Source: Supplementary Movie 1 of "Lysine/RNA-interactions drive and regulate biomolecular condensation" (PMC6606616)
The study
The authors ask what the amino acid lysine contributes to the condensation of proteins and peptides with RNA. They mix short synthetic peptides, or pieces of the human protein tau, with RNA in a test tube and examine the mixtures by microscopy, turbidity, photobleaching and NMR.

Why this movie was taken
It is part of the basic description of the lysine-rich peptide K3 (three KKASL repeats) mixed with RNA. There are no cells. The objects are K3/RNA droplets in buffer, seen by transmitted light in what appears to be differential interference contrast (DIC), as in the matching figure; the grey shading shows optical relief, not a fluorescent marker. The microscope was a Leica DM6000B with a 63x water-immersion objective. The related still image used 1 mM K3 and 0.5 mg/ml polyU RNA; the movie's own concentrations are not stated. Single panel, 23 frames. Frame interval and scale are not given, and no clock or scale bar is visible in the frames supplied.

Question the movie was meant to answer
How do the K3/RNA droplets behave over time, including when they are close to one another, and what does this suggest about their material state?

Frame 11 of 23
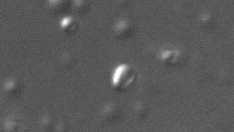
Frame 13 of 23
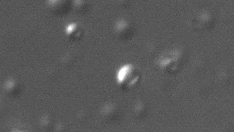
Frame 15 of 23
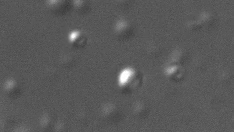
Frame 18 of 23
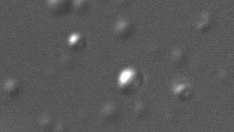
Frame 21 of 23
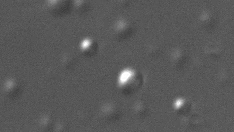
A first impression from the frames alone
Unfused droplets go through the same ring loss and cap rounding as the fused one, so the late rounding may be a height change. Frames: the fused droplet loses its inner line and its cap becomes shorter and broader around frames 14-15. The upper-left droplet, which fuses with nothing in view, loses its inner ring around frames 17-18 and its elongated cap becomes rounder by frames 20-22. The right-hand droplet does the same around frames 19-20. The fixed blurred droplets look equally blurred throughout, so a refocus of the whole microscope is unlikely. Inference: each mobile droplet probably moves through the focal plane by itself. The jump at frames 10-11 and the lasting larger cap remain evidence for fusion. Cap rounding after about frame 13 cannot safely be read as capillary relaxation, so a viscosity or relaxation time taken from it would be biased. This corrects the earlier notes, which treated cap rounding as the better evidence.

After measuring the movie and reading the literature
Symmetry, not cap length, shows merged droplet rounding
The first reader was right that the bright cap's length depends on a droplet's height, but in the one merger in this movie the image also loses a left-right imbalance that a simulated round droplet never shows at any height, so real rounding is probably visible too, unless the droplet simply rotated.

When two liquid droplets merge, surface tension pulls the product round. The first reader warned that the late rounding here might only be a change of height, because droplets that merged with nothing lost their inner ring and rounded too.

Two results limit any answer. There is one fusion event, and one of the two unpaired droplets, the right-hand one, also loses asymmetry without a visible merger (0.15-0.26 early, up to 0.34, then 0.10 at frame 20). It overlaps blurred objects for part of that time. A focus stack, the decisive test, cannot be run.

The observation is mostly there. All three mobile droplets lose the ring, at frames 14-15, 17 and about 20, and all three caps shorten, though the fused one changes far more. Fixed blurred droplets keep their contrast, so the microscope was not refocused.

The first reader's caution about cap length is upheld. In a simple DIC simulation with assumed size and optics, the cap aspect ratio of an unchanging sphere runs from 1.0 to 2.9 with height. The fall in the fused droplet, from 2.27 to about 1.54, therefore cannot by itself prove relaxation, even though most of it precedes ring loss.

Mirror symmetry is the better test. The simulated sphere is symmetric about the shear axis at 9 of 9 heights; a fixed 1.5:1 ellipsoid never falls below 0.22. The fused droplet falls from 0.355 to 0.075 and its tilted cap aligns with the expected line, while the upper-left droplet stays at 0.08-0.14. The other movies agree: the Movie 3 pair goes from 0.20-0.48 to 0.11-0.12 after fusion, and the Movie 2 pair from about 0.5 to 0.26, while one mobile ringed droplet stays at 0.11-0.14.

So height and real rounding probably both act (about 70%). The fall to 0.207 by frame 14 could be height alone; the later fall to the floor could not, in this model. Rotation of a still-elongated droplet is not excluded.

The fused droplet also stops moving at about frame 16 (steps of 0.0-0.3 px afterwards). It may have stuck to a surface; that is inference. About 84% of its asymmetry had gone by then.

No relaxation time should be taken from this movie. The paper takes none in what I examined; it uses the movie to say droplets fuse, and relies on FRAP. The nearest opened paper, PMC11145189, already covers aspect-ratio fusion analysis and surface confounds. This is a reading note for one movie, not a new biological result.

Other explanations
(a) Height change alone, droplet already round at frame 11: about 8%. For: ring loss, AR and asymmetry covary in UL; a simulated sphere's AR changes enough with height. Against: the simulated sphere has no asymmetry, while C starts at 0.355.
(b) Rigid rotation of a still-elongated droplet onto the shear-normal or end-on: about 12%. For: cap orientation turns from -30 to -45 degrees; such a body would also look symmetric. Against: smooth decline and a steady floor; not simulated.
(c) Another optical cause of asymmetry, as in R (overlap, blur, hidden neighbour): about 10%. For: R. Against: C sits on a clean background and UL shows none.
(d) Surface contact shaping the rounding: can affect the tail; 16% of C's asymmetry remained at frame 16. Earlier contact cannot be excluded.
(e) Whole-microscope refocus: under 3%.

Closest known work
Nearest opened: PMC11145189 (passages). It states that condensate-glass interactions can alter material properties and measures inverse capillary velocity from aspect ratio of fusing condensates. Same: aspect-ratio readout and surface confound. Differs: fluorescence, other condensates, no DIC height or symmetry test.
PMC7492283 (opened, passages): polylysine droplets fuse with eta/gamma about 0.012 s per micrometre on Pluronic-treated glass. Differs: longer peptides, fluorescence; Movie 1 has no time or length scale, so no comparison.
PMC8514506 (opened, passages): droplets fall, fuse and settle on a coverslip; trap-based.
PMC4698694 (abstract only): depth-from-defocus tracking of coalescing drops; different system.
PMC12291466 (abstract only): label-free holography of condensates.
Left as new: only the mirror-symmetry check on this one DIC fusion and its arrest. No direct precedent surfaced in checks, but that search was narrow.

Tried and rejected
- AR size and timing as proof of relaxation (my first draft): withdrawn, since a simulated sphere's AR varies 1.0-2.9 with height, and Movie 3's fused droplet keeps AR 2.15-2.45 while becoming symmetric.
- Exponential fit of asymmetry (3.6 +/- 0.4 frames): not used as a relaxation time; its fitted floor, 0.047, lies below the measured 0.075.
- First ring metric misleading for UL after frame 17; replaced by peak prominence.
- R as a clean control: rejected, but reported as counter-evidence.
- Global refocus: rejected.
- Shared flow: step correlations mixed, up to 0.53 with p=0.05; not settled.
- UL landing at frame 22: one small step only, not claimed.

